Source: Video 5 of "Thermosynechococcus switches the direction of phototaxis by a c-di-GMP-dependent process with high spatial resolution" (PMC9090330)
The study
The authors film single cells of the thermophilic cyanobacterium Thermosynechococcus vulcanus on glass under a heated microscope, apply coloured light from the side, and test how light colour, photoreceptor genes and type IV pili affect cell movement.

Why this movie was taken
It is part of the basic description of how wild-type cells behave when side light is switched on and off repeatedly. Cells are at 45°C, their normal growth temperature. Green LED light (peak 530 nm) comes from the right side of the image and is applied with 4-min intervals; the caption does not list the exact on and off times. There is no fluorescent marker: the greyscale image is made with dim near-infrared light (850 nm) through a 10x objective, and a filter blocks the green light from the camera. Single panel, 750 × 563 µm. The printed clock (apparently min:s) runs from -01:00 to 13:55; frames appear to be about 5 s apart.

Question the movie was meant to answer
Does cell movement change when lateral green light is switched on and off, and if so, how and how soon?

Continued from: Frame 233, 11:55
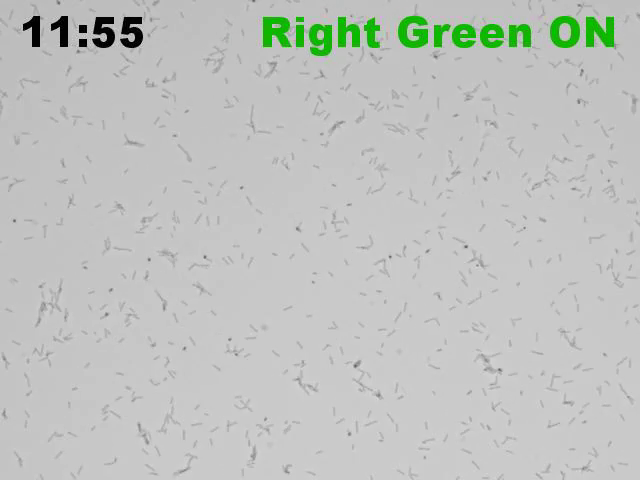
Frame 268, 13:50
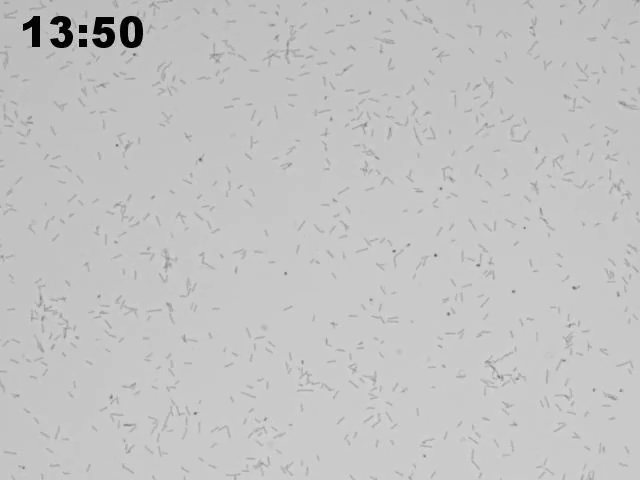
The cells lose their shared heading again in the second dark period, so the lampward bias depends on continuing light and is reversible. In nearly two minutes they should have covered over 100 µm at light-phase speeds. Instead, the dense lower-middle knot shifts only about 10–15 µm, all by 12:15, then stays put. The large far-edge cluster and two other lower-middle clusters also stay near their 11:55 positions, as does a faint mark on the glass.

The lull recurs too: several forked groups and single rods keep almost the same layout from 12:15 to 12:55, some to 13:10, before many rearrange by 13:30. Losing green light may briefly cut the energy for pilus motors until respiration compensates, or receptor signalling may reset slowly; the movie cannot separate these.

End-on spots are sparse until about 13:10, then more numerous by 13:30, matching the delay after the first lamp-off. One long-fixed spot has gone by 13:50, so it was probably an anchored cell rather than debris.

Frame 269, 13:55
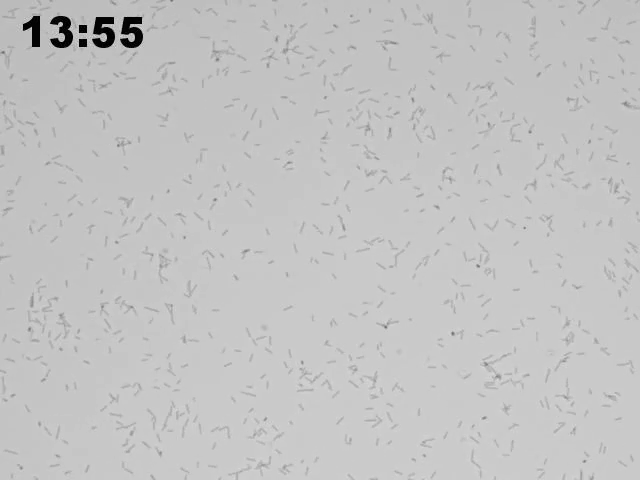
The cells are still crawling in the dark without a shared heading. In the large cluster near the edge away from the lamp, rods swing, fold and change neighbours in five seconds, and a compact knot on its lamp-facing side opens into a triangle. Yet these groups stay where they were, as does a faint mark on the glass, and many single rods barely move. Pili are probably still pulling, with opposing or short-lived pulls that bring little net travel.

Several sharp end-on spots present at 13:50 are gone by 13:55, with a few appearing elsewhere and at least two staying put. Rods can therefore tip up and lie down within seconds without green light. This swing, from about 19 spots to 12, is modest beside the first lamp-on, when roughly three quarters of about 48 disappeared, so ordinary fluctuation explains little of that change, though it may have contributed to the smaller drop at the second lamp-on.

Heading is the firmer light effect: it reappeared within roughly 20–30 s of the second lamp-on and faded within about 15 s of darkness, probably through receptor signalling that biases existing pili.

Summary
*Thermosynechococcus* cells crawl over glass, probably by extending, attaching and retracting type IV pili, and side-on green light biases which way they go. Before any green light, from -01:00, they already crawl without a shared heading. After the lamp comes on at 00:00, upright cells lie flat within 10 s, rods link into chains and stars by 00:20, and a weak lampward bias appears at about 00:30 that roughly doubles by 02:20–02:50. Net drift is then about 0.5 µm/s, with the best-followed groups near 1–1.5 µm/s. The lamp is off by 04:00 and the bias is gone by 04:10. Many cells then nearly stop, most of all at 04:20–04:40, before undirected crawling recovers by about 05:35 and linked groups come apart. The second lamp-on, at 08:00, repeats the sequence: linking by 08:15–08:25, bias by 08:20–08:30. It lasts to 11:55 without clear adaptation, though groups surge and stall, and is lost again by 12:15. Rods point every way throughout, so light probably makes receptors redistribute pilus activity around each cell rather than turn it toward the lamp. Pili and signals are not visible here, but in the authors' film of cells lacking the pilus motor PilB the cells barely move and lamp-on changes nothing visible.

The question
Yes: lateral green light turns undirected crawling into net movement toward the lamp, and removing it ends that movement. The change occurs in two light periods and reverses in two dark periods while marks on the glass stay fixed. In light, roughly half to four fifths of followed patches shift lampward over 20 s (00:20–04:00 and 08:20–12:00), against about a fifth to a quarter in the dark, where as many go the other way. How soon: the bias appears about 30 s after the first lamp-on and 20–30 s after the second, and a companion wild-type film shows a similar delay. It disappears within about 10–15 s of darkness. Posture and linking change sooner, within 10–20 s of lamp-on. My evidence comes from whole-field displacement and from groups with insecure membership, not tracked single cells, and with only one lamp position, direction sensing cannot be separated from a fixed preference expressed in light.

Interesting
1. An unusually long rod travels sideways toward the lamp (01:25–02:20), and rods in moving groups keep all angles. Pili at both poles may pull toward the same flank, as described for this species (PMC12288463), which needs light direction sensed across the short axis. Fairly sure of the movement, unsure of the sensing. Test: image labelled pili or beads carried by them in single cells, and move the lamp.

2. Many cells pause after each lamp-off, until the field is about as still as the PilB mutant, then resume undirected crawling. Motor energy may drop until respiration compensates, or receptor signalling may reset slowly. Sure of the lull, unsure of the cause. Test: add dim, non-directional red light, inhibit photosynthesis, or film photoreceptor mutants.

3. Rods join into chains and stars within about 20 s of each lamp-on and come apart over minutes in the dark: separate objects fall from about 640 at 08:05 to 460 at 08:25 and are back near 600 by 13:50. Clustering is therefore largely switched by light rather than a slow build-up with time on glass. Pili probably catch neighbours as well as glass, which could make pulls cancel and explain uneven stalling. Sure of the linking and its reversal, unsure of what holds cells together. Test: vary cell density, and compare pilus and polysaccharide mutants, in light without a direction.

